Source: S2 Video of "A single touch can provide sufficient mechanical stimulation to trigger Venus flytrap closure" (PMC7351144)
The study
The authors use a force sensor on a microrobot to bend the sensory hairs of intact, living Venus flytraps (Dionaea muscipula) at controlled speed and amplitude, and relate the mechanical stimulus to electrical signals and to the trap's response.

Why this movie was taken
It shows one slow deflection, meaning one back-and-forth movement of the probe, on a sensory hair of a trap that had not been stimulated beforehand. It is ordinary colour USB-microscope video with no fluorescent marker. Labels in the frame mark the side view, the sensory hair and the force probe. The probe pushes along x, parallel to the midrib; x, y and z axes are drawn. Metal levers rest against the lobes just below the marginal teeth, to measure snap force and to protect the probe by preventing full closure. Scale bar 2 mm. No clock is printed; frame interval and playback speed are not stated. Whether other views appear later in the file is unsure.

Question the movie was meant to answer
How do the sensory hair and the trap behave during and after one slow deflection, and where along its length does the hair deform?

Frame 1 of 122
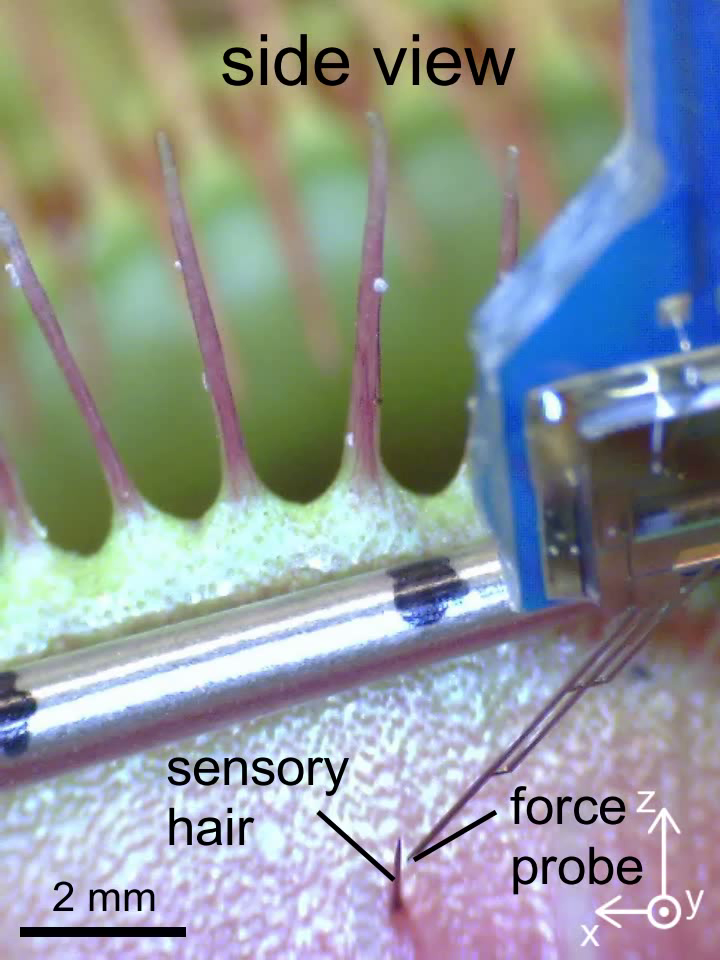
The trap is armed and at rest: its lobes stand apart, its marginal teeth are spread, and the sensory hair rises straight from the pigmented inner epidermis, whose grainy texture probably comes partly from digestive glands. The hair is a touch organ. Earlier anatomical work describes a stiff, tapering lever on a flexible base, with a notch ringed by sensory cells. Bending concentrates strain there and is thought to open mechanosensitive ion channels, depolarizing these cells. If this receptor potential reaches threshold, an action potential with a calcium rise spreads over both lobes. Classically, two action potentials within about 30 seconds are needed; the lobes then release stored elastic and hydraulic energy and snap shut, a safeguard against closing on rain or debris.

The experiment asks what one slow back-and-forth bend does to an unstimulated trap. The force probe lies against or just beside the upper part of the hair, ready to push along x, and the hair shows no visible bend, so its sensory cells are probably not yet strained appreciably. Action potentials cannot be seen here; only hair shape and lobe movement can report the response. The lever below the teeth will meet a closing lobe and limit how far it travels.

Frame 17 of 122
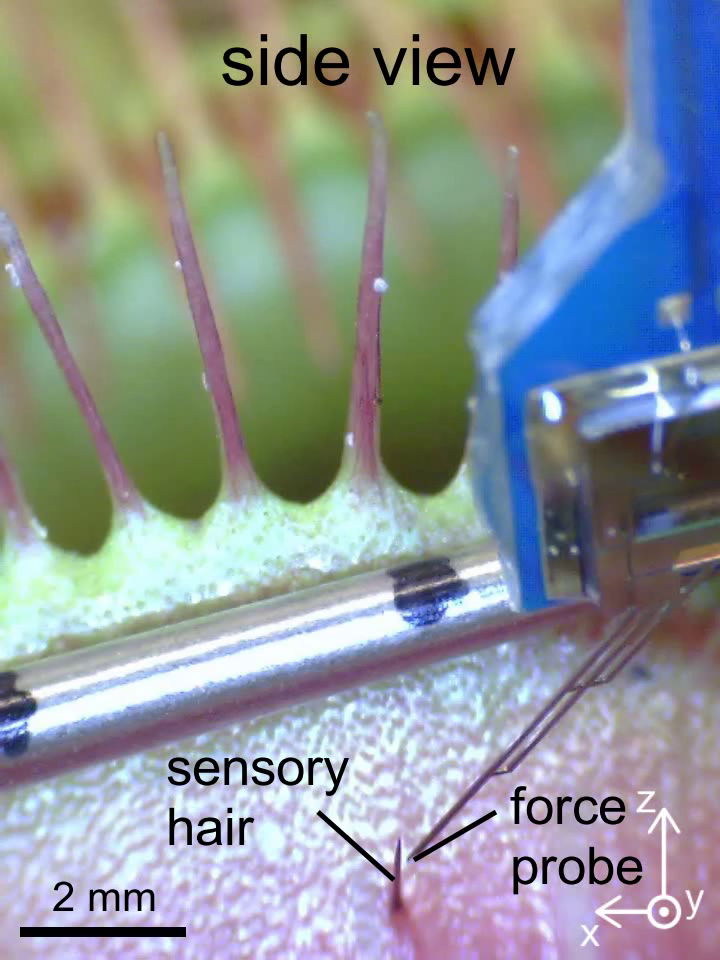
The trap is still shown armed, with the sensory hair straight, its base untilted, the lobe margin and teeth in place, and the force probe not yet advanced along x. The sensory cells at the hair's base have therefore probably received no appreciable strain.

Nothing at all changes on the plant or the equipment, so this stretch is most likely one held picture under the labels rather than a trap filmed at rest. It gives the starting posture of hair and lobe, but it cannot show how stable an unstimulated trap stays with the probe poised beside the hair and the lever resting below the teeth. Nor can it exclude an earlier action potential, because one alone classically leaves the lobes still and the film carries no electrical record.

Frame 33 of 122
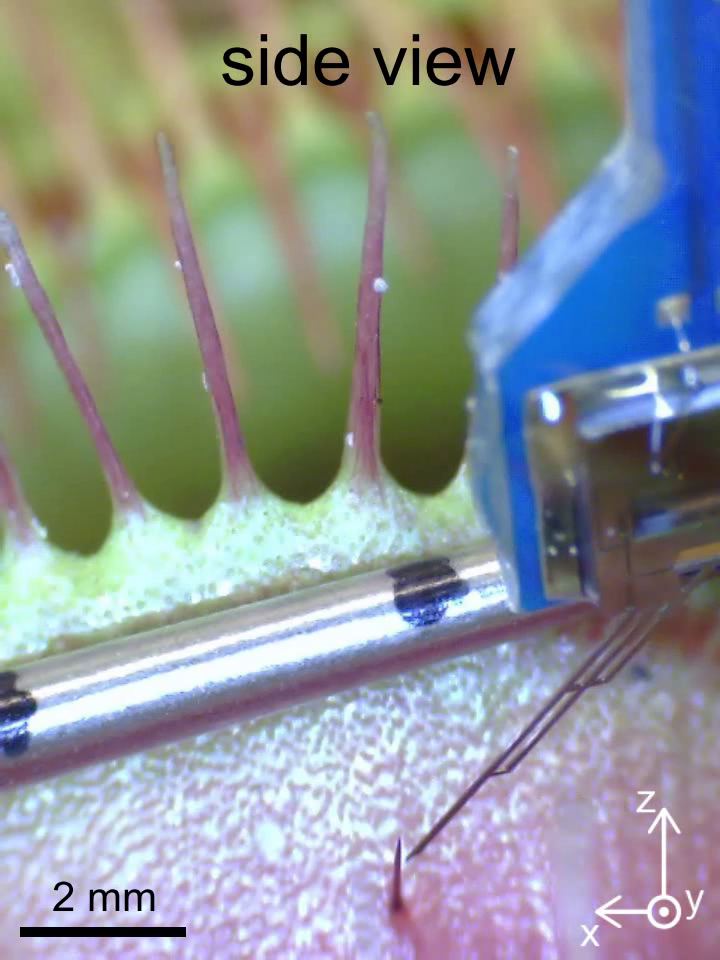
The trap remains armed and at rest. The sensory hair stands straight from its base, and the lobe margin and teeth have not moved. A gap of about 0.06 mm still separates the force probe's tip from the upper part of the hair, so the sensory cells at the base are probably still at their resting strain and membrane potential, and contact has not begun.

The held picture ends only at the very close of this interval, when the probe makes its first step of about 0.01 mm along x without reaching the hair. The trap's starting posture is therefore secure, but almost none of this stretch shows a living trap over time, so it says little about how still the lobe would have stayed by itself.

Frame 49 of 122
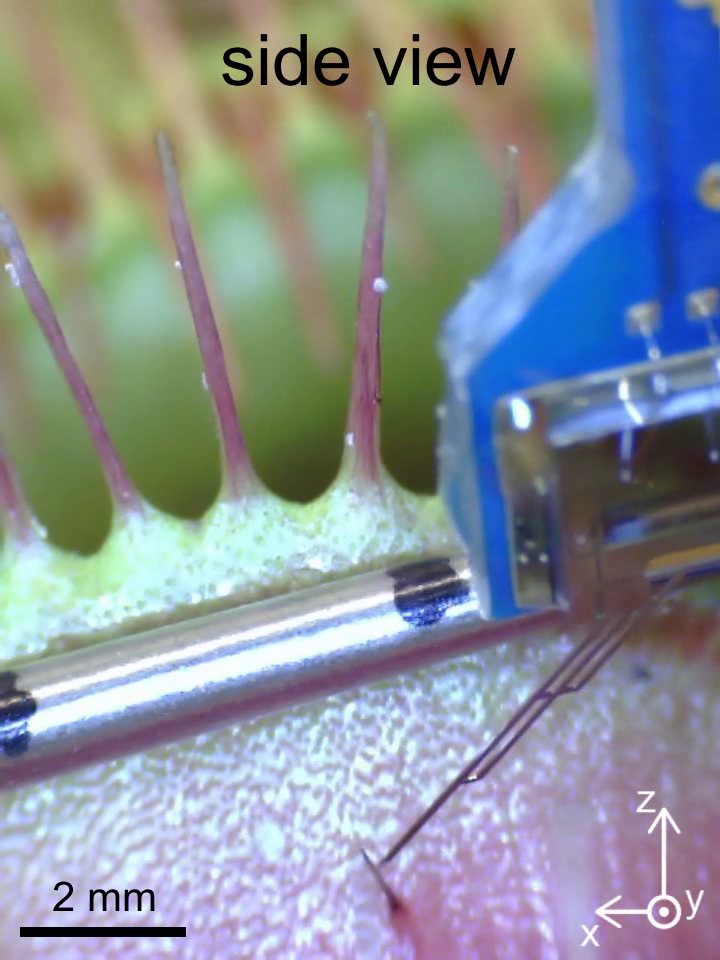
The sensory hair is now being bent, and it gives way at its base rather than along its shaft. The probe first crosses a small gap, so it was beside the hair rather than loading it. Once in contact, it gradually tips the hair along x, to roughly 30 degrees from its starting posture in this view. The shaft stays nearly straight while the foot hardly shifts, as expected of a stiff lever on a flexible hinge. Strain therefore probably concentrates in the basal notch, stretching sensory cells on the pushed side and compressing those opposite.

This strain has probably opened mechanosensitive channels and depolarized those cells. The lobe margin and teeth have not moved, so the trap has not released its stored energy. That fits no action potential yet, or one insufficient for closure; the film cannot distinguish them. Whether so slow a bend can evoke more than one remains open.

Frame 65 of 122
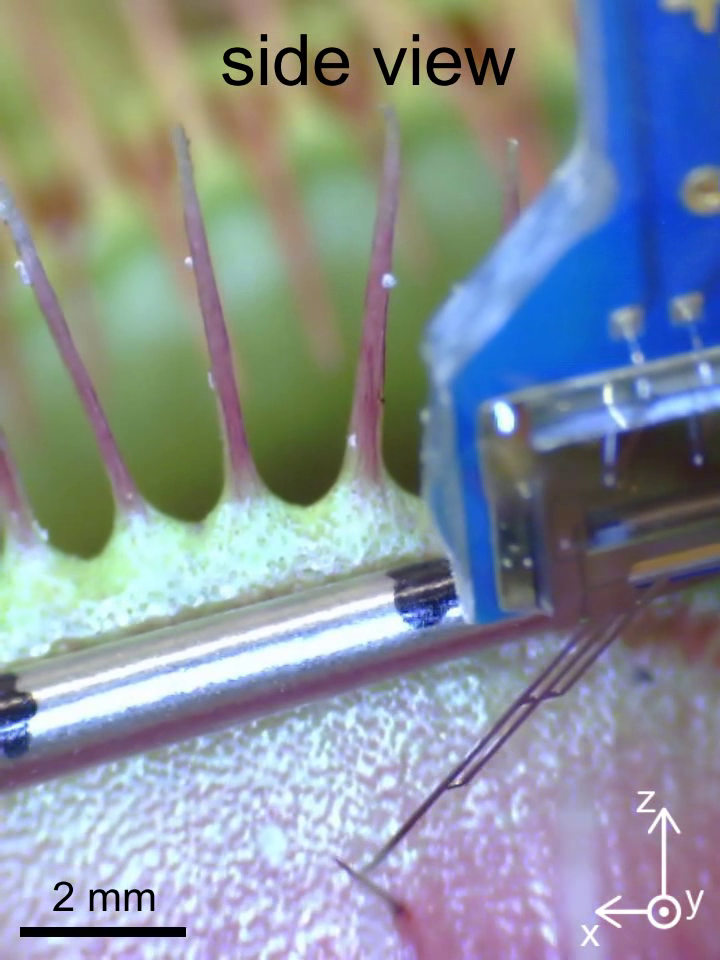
The trap has probably fired while the sensory hair is still on its outward stroke. The probe advances steadily and tips the hair roughly another 20 degrees in this view. The shaft stays nearly straight and pivots at its foot, again placing the strain in the basal hinge; it also looks longer as it tips, so part of its true angle lies along the line of sight.

After about 0.35 mm of travel in contact with the hair, the marginal teeth begin to lean. The lean grows picture by picture to about 0.15 mm at a tip and has not stopped. The inner epidermis, hair foot and lever shift with it, by a few hundredths of a millimetre, while the background stays still. The teeth move opposite to the probe, even far from it, so drag is an unlikely cause; the lobe has more likely begun to close and is pressing the lever. Closure runs along y, towards the viewer, so this view hides most of it.

If so, one slow bend was enough. Related force-sensor work found action potentials only while hairs were moving, not while held bent, and closure after single bends at intermediate speeds (PMC8595191). In the companion recording of a single bend, two action potentials preceded closure during the outward stroke. The same is likely here, but no electrical record confirms it.

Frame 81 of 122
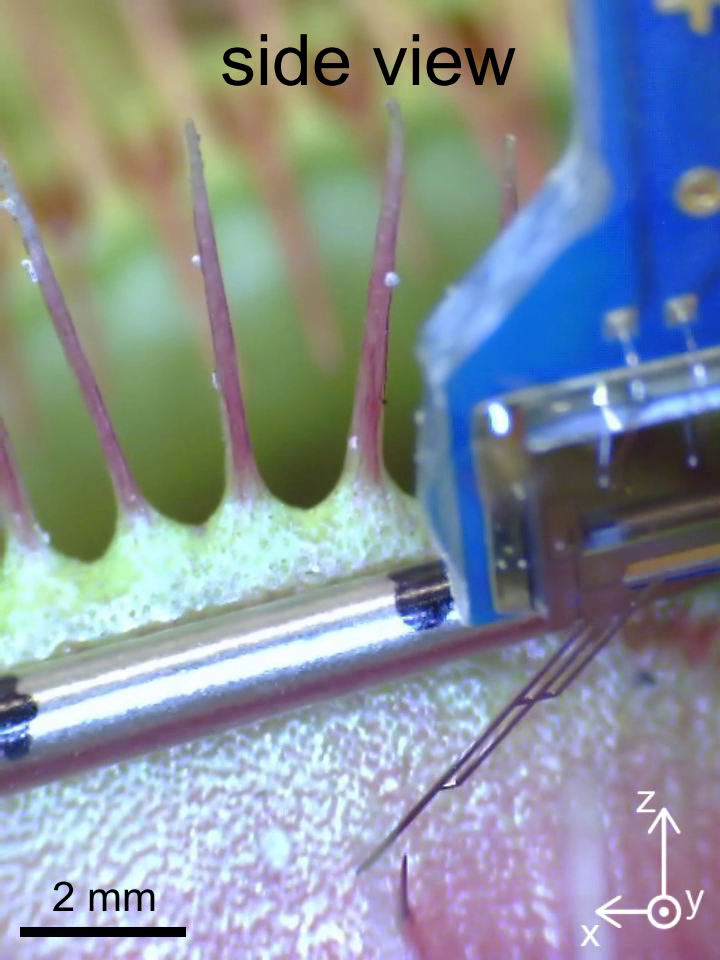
The sensory hair escapes the probe and springs back towards upright, showing that its basal hinge stores elastic energy and survives the large bend. The probe first pushes on by about 0.1 mm, tipping the hair to about 60 degrees in this view; from one new picture to the next the hair then stands free behind the probe tip. In that same step the probe backs up, by about 0.05 mm in all before it stops. The hair tip returns by nearly 1 mm, far more than the probe retreats, so the hair slipped past it, perhaps helped by this small reversal. The hair first stands about 7 degrees short of upright and straightens slowly, suggesting a mostly elastic hinge with a viscous remainder. Unloading should relieve much of the strain on the sensory cells.

The trap keeps moving without a pause: the teeth lean another 0.1 mm or so in the same direction, by less in each new picture, and the epidermis and lever creep with them. This motion began long before the hair slipped, so the recoil is not its cause. The lobe probably continues to close against the lever, though neither action potentials nor snap force is shown.

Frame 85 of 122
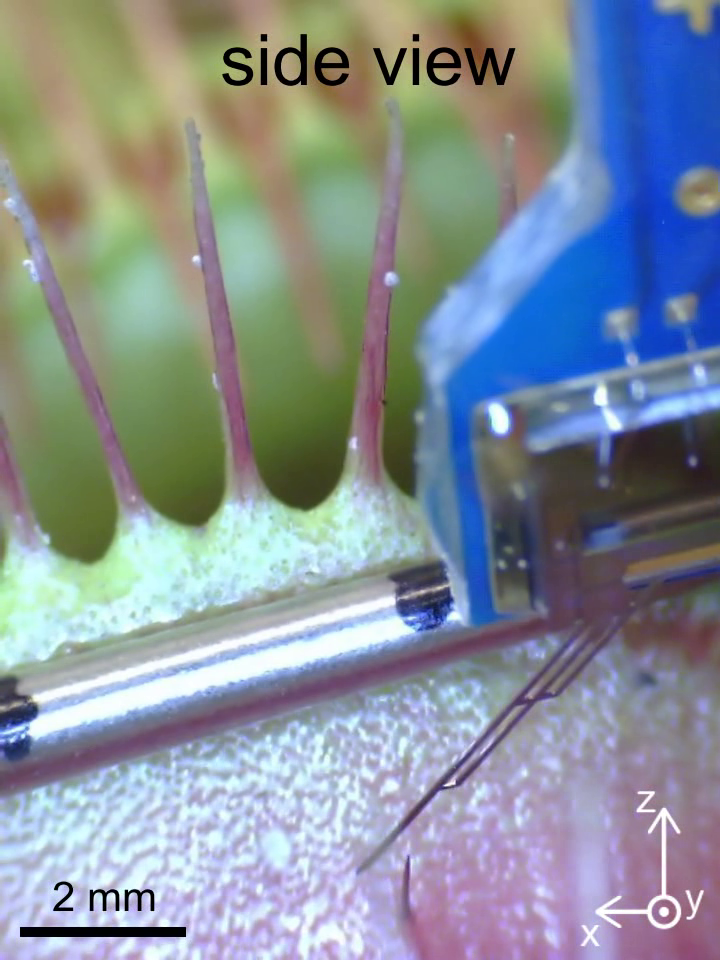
The sensory hair is finishing its recoil slowly. With the probe now still beyond it, the free shaft creeps back against the push direction by about 0.05 mm at its tip, roughly 3 degrees in this view. The epidermis nearby moves only about 0.01 mm, so most of this is the hair turning at its base rather than being carried by the lobe. A fast recoil followed by a small, slow remainder suggests that the hinge is viscoelastic: stretched walls return at once, while wall polymers, and perhaps water shifted between compressed and stretched cells, relax later. Hairs held bent in related work did lose force over time, and wall viscoelasticity with water transfer was proposed to shape the sensory cells' response (PMC8595191). The last strain on these cells therefore probably fades gradually.

The tooth tips hold their new lean, but the lobe has not stopped: its inner surface, margin and the lever creep on together by about 0.01 mm. The lobe is probably pressing the lever slowly aside. The unloaded hair does not reset the lobe, as expected if closure, once triggered, no longer depends on hair strain.

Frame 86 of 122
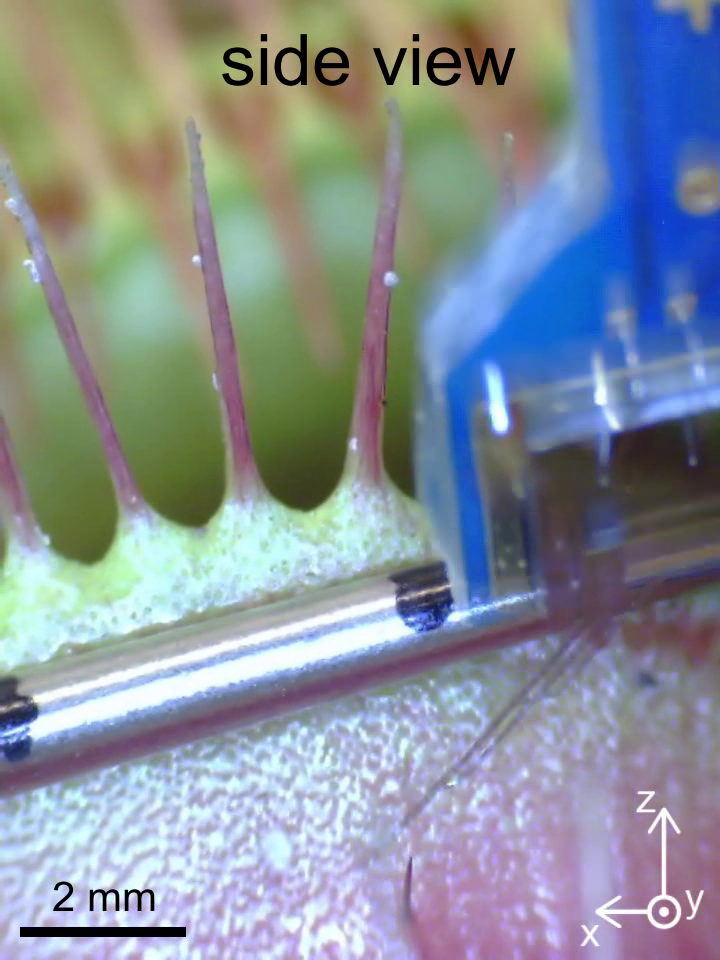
The sensory hair stays nearly upright and receives no visible second bend as the force probe abruptly lifts away. The probe's motion blur runs mainly along z, and its tip now appears faintly above the free end of the hair, so it is being withdrawn rather than dragged back along x. The hair tip moves on by about 0.03 mm in the direction it was already recoiling, so it is finishing its return rather than being pushed. The sensory cells in its basal notch are therefore probably not being strained again, and this lift is unlikely to act as a second touch. A brief, very light contact cannot be excluded.

The teeth keep the lean they gained from the outward bend onwards, and the epidermis and lever creep on by about 0.01 mm. This lift therefore does not explain the response, which supports the slow bend itself as the trigger. The lobe is probably still pressing the lever aside; closure has slowed but not visibly ended.

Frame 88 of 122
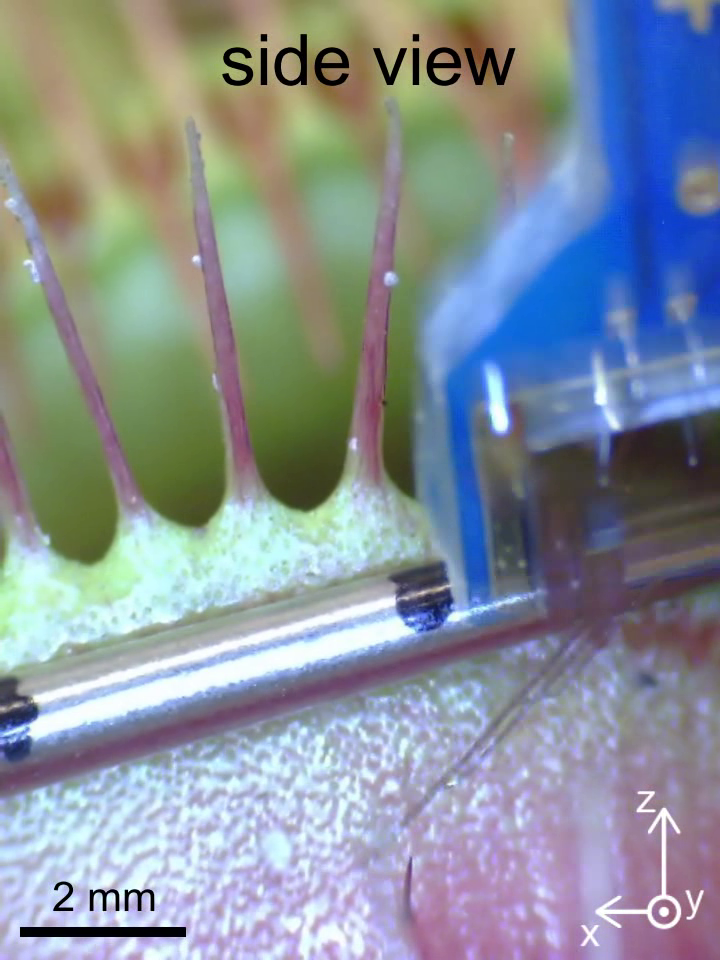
The trap shows no new response. The sensory hair stays nearly upright and free below the probe tip, and the teeth and lobe margin keep the lean they gained earlier. The probe's streaked blur also stays in exactly the same place without the probe travelling any further, so this is probably one exposure held over several frames rather than a living trap seen at rest.

This stillness therefore cannot show whether the lobe has finished changing curvature, is pressing harder on the lever, or is about to move again. It also adds nothing on whether the hinge has fully relaxed or the sensory cells have returned to rest. The last reliable state is the one already described: a hair that recoiled at its base without visible damage, and a lobe that kept its lean after the hair was released. My earlier reading of the probe lifting away rests on that single blurred exposure, so its withdrawal is not yet seen through to the end.

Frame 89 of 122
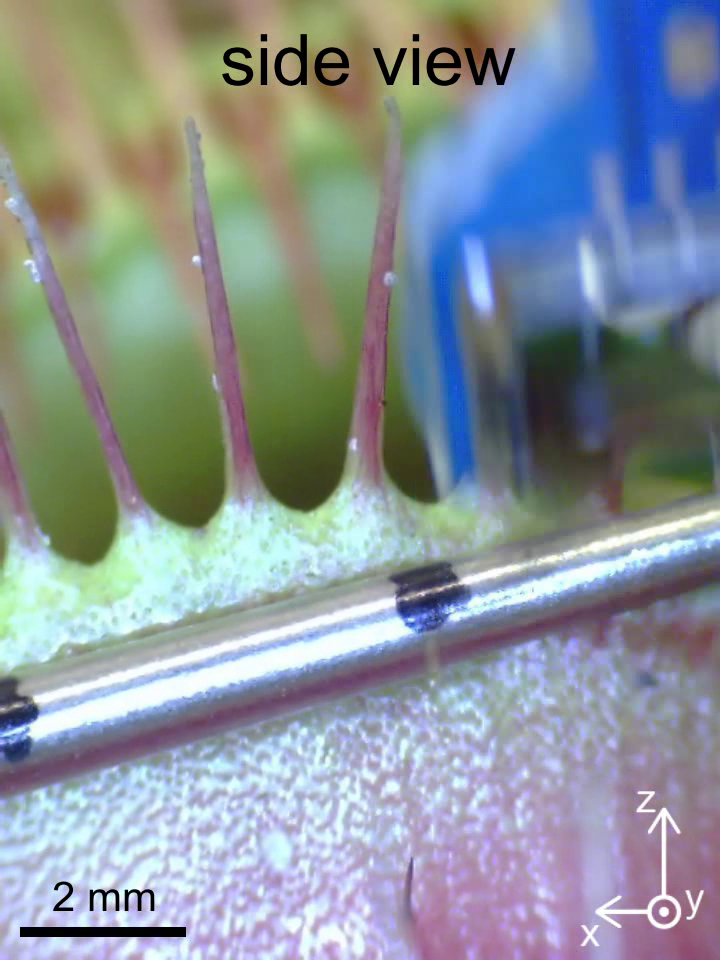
The sensory hair is now free of the force probe and stands unchanged, so its own basal hinge is holding it nearly upright. The probe has lifted on along z, its faint tip now roughly 2 mm above the hair's free end, which settles the withdrawal I had left open. The hair neither tilts nor springs as the probe leaves, so the probe was not propping it up, and the sensory cells probably receive no second stimulus.

The slow stimulus was therefore effectively a single outward bend: the hair returned by its own rapid recoil, not at the probe's controlled speed. That recoil could also have excited the sensory cells, but the teeth had already leaned before it, so it is not needed to explain the response.

The visible teeth and lobe margin keep their lean. The lobe may still be pressing on the lever, but no further closure shows over this single step.

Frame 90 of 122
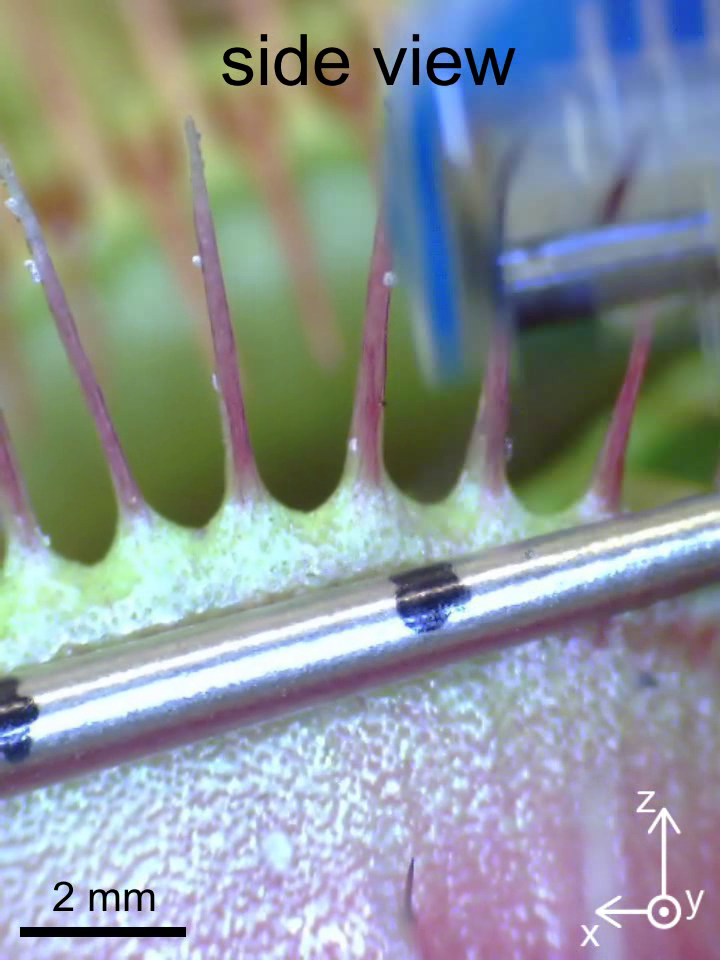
The trap holds its triggered posture with nothing touching the sensory hair. The hair stays nearly upright, and the lobe margin and visible teeth do not shift as the force sensor lifts further along z, so the sensory cells probably receive no new strain.

The rising sensor uncovers the lower parts of two more marginal teeth. They stand evenly spaced on an intact margin, and no visible tooth bends as the sensor passes in front. Brushing by the equipment is therefore not disturbing the margin now, but these two teeth cannot show whether they took part in the earlier lean, because no immediately preceding view of them is available for comparison.

From here, any further lobe movement should come from the trap itself: continuing turgor and curvature change, or pressure against the lever. In other work, a trap that closes without further stimulation reopens over many hours, so the retained lean is expected on this timescale.

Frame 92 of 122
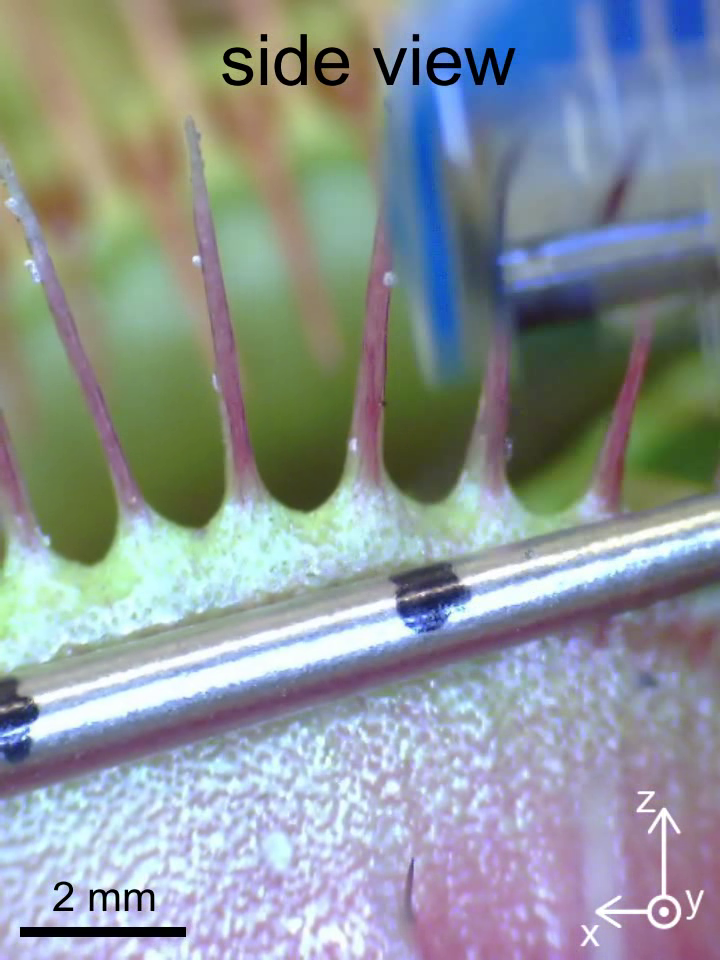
The trap shows no visible change: the sensory hair stays nearly upright and untouched, and the lobe margin and teeth keep their positions. The lifting force sensor has also stopped with its blur unchanged, so this is another single exposure held over several frames. It therefore cannot show whether the lobe has settled or is still pressing on the lever, nor whether the hinge has fully relaxed.

Such holds recur through the film, with each new picture lasting about one to four frames, so frame counts alone are a poor clock. During the outward push, however, the probe advanced the same 0.04 mm or so from each picture to the next, which suggests that the pictures themselves were taken at even intervals. On that scale the tooth lean was a gradual, slowing movement over many pictures. The hair's main recoil took one picture and its small remainder several, so the contrast between a fast elastic recoil and a slow viscous one holds.

